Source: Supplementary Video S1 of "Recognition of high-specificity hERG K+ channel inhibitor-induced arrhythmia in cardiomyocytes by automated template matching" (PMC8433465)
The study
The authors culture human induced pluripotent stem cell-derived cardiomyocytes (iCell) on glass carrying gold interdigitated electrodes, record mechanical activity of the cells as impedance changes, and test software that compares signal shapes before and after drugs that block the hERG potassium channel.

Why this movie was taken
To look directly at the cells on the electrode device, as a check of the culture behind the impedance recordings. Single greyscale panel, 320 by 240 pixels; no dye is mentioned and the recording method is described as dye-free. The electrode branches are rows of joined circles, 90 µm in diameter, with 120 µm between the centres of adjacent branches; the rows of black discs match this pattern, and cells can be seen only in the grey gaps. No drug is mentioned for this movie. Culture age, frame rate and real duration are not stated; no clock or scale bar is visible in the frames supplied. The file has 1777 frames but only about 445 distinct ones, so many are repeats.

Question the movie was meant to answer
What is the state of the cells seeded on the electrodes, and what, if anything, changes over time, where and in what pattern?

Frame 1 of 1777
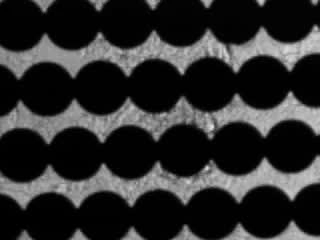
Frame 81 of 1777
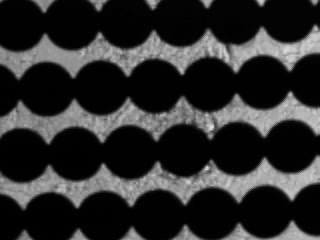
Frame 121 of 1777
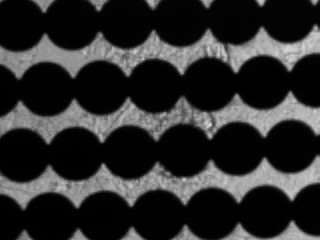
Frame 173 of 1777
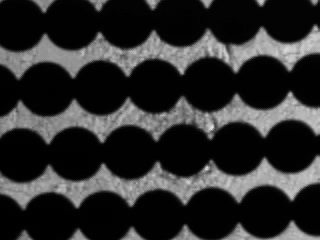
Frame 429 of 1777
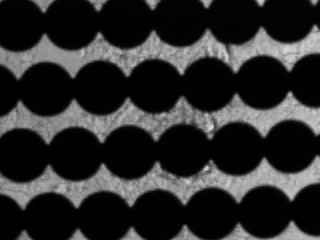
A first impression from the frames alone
Three strongly moving landmarks may be one hidden sheet edge crossing two electrode rows. Seen: the crease, the arc and the bright spot lie along one steep, roughly straight line about 200 µm long, judged from the 90 µm discs. In each gap the tissue on the granule side of this line is thick and ridged, and on the other side it is smoother. All three landmarks are drawn toward the thick side in the contracted frames (for example 203, 914 and 1726). Inference: a continuous boundary between a thick, strongly contracting layer and a thinner or less contractile one runs across the gold. That would explain why motion is largest there: a thick edge is held back least by its thin neighbour. The smooth side could be thin cardiomyocytes or non-myocytes. Three points can also line up by chance.

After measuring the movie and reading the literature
Heart-cell sheet shortens beside tissue that lengthens
In all 22 beats of one cultured heart-cell sheet, rough tissue on one side of three roughly aligned landmarks shortened while the smoother tissue beside it lengthened, but the movie cannot show whether one hidden edge joins the landmarks.

Whether the three landmarks are one edge cannot be tested here: gold hides the tissue between the gaps, and a movie without stains shows neither thickness nor cell type. What can be tested is how the visible tissue deforms.

The sheet beats 22 times. After drift correction the discs stay fixed to 0.01 px while tissue moves by several pixels, and known artificial shifts were recovered. The crease, arc and bright spot lie within about 3 px of a line some 200 µm long, and all move to the rough side, by about 2 px in the upper gap, 3 in the middle and 5 in the lower.

In each of the three gaps the rough side shortened and the smooth side lengthened in 22 of 22 beats; resting pairs treated the same way gave 0 of 21. Mean changes were -2.8 and +7.9%, -4.1 and +2.8%, and -11.1 and +9.4%. Among 507 trial lines, 28 gave this pattern in all three gaps, all close to the proposed line. The turning zone is therefore real in this field, though these are repeats of one place and neighbouring gaps are not independent. Motion runs smoothly across the landmarks, so this is not a free edge.

Several measurements go against the single-edge idea. The crease and arc do not follow the joining line (-1 and +18 degrees against -9). The fitting lines vary widely in slope, so the data define a zone rather than a line. The texture step holds in two of three gaps; in the upper gap roughness is a narrow band. The smooth side is not simply passive: between the upper and middle gaps it shortens vertically by 2.4-3.6% out to x = 300, and low-texture tissue at far left also shortens by 2.9-3.9%. Smoothness therefore does not identify cells that fail to contract.

My best account is ordinary mechanical unevenness in a connected layer (about 75%), with active pulling inferred and not shown. One continuous edge remains possible (about 18%).

The source paper uses the movie only to confirm seeding and viability. All six figures and the supplement text contain no motion map; the supplement pictures could not be opened. The nearest paper, PMC9299844, reports local motion differences on rigid surfaces and models strong cells shortening while neighbours stretch. What remains new is a measured example in one field on electrodes. Stains, thickness measurement and transparent electrodes would decide the rest.

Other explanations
1. One continuous thick-sheet edge crossing two electrode rows, thinner or non-myocyte tissue beyond. For: near alignment; strain reversal in 3 of 3 gaps, clustered near this line (28 of 507 lines); texture step in 2 of 3 gaps. Against: tangents do not follow the line, upper roughness is a narrow band, the smooth side also shortens in y. The 28 lines span slopes from -0.4 to +0.1, so the data fix a zone about 20-30 px wide and not a line. About 18%.
2. Unrelated clusters aligned by chance. For: only three points, chosen because they move most. Against: in the scan the single-gap reversal occurs almost only around x = 182-238 in each gap (one more site, x = 102-110, in the lower gap). About 5%; neighbouring gaps are mechanically coupled, so the scan fraction is not a p value.
3. Drift, focus or compression artefact. Against: fixed discs, shift controls, sham 0 of 21 in each gap. Focus change during contraction is not excluded for single features such as the lower spot, which goes under the gold. About 2%.
4. A mound contracting onto the third-row disc. Against: tissue just above that disc moves up and left, away from it. Rejected.

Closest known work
PMC9299844 (opened by passages) is the nearest: hiPSC-cardiomyocyte monolayers, including iCell, on rigid glass or plastic show strong local differences in motion, and a one-dimensional model gives shortening of stronger cells while adjacent weaker cells stretch. Same: stiff surface, neighbours with opposite length change in one beat. Different: their stretching is modelled and attributed to calcium differences and adhesion; no electrodes and no thickness edge in the passages read. Left as new: only a measured example, one field, of adjacent shortening and lengthening in the gaps of an electrode array.
PMC7511828 (opened by passages): motion vectors of sheets on electrode arrays, contraction from several sites; no edge described in the passages read.
PMC4632504 (opened by passages): cardiomyocyte-fibroblast co-cultures with impedance, heterogeneous fibroblast distribution shown by staining; no beat strain across a border in the passages read.
PMC9081091 (opened by passages): same circle-on-line geometry, impedance analysis; no thickness or edge hit.

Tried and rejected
Dense optical flow gave impossible vectors at left and was replaced by masked block matching with shifted-image controls. Blocks at lower x = 200 and 248 and middle x = 276 in a check are mismatches and were not used; they spoil the speed maximum in the middle gap there. Triangles at the top and bottom image edges: too few pixels to extend the line. Motion centred on the third-row disc: vectors disagree. The error values in a check come from overlapping blocks and are too small, so per-beat counts replace them as the main test. Four lines of 507 gave the opposite reversal in all three gaps. In the middle gap, segments left of x = 172 and at x = 262 have irregular time courses. Real time and conduction order were not judged: repeated frames and no clock.

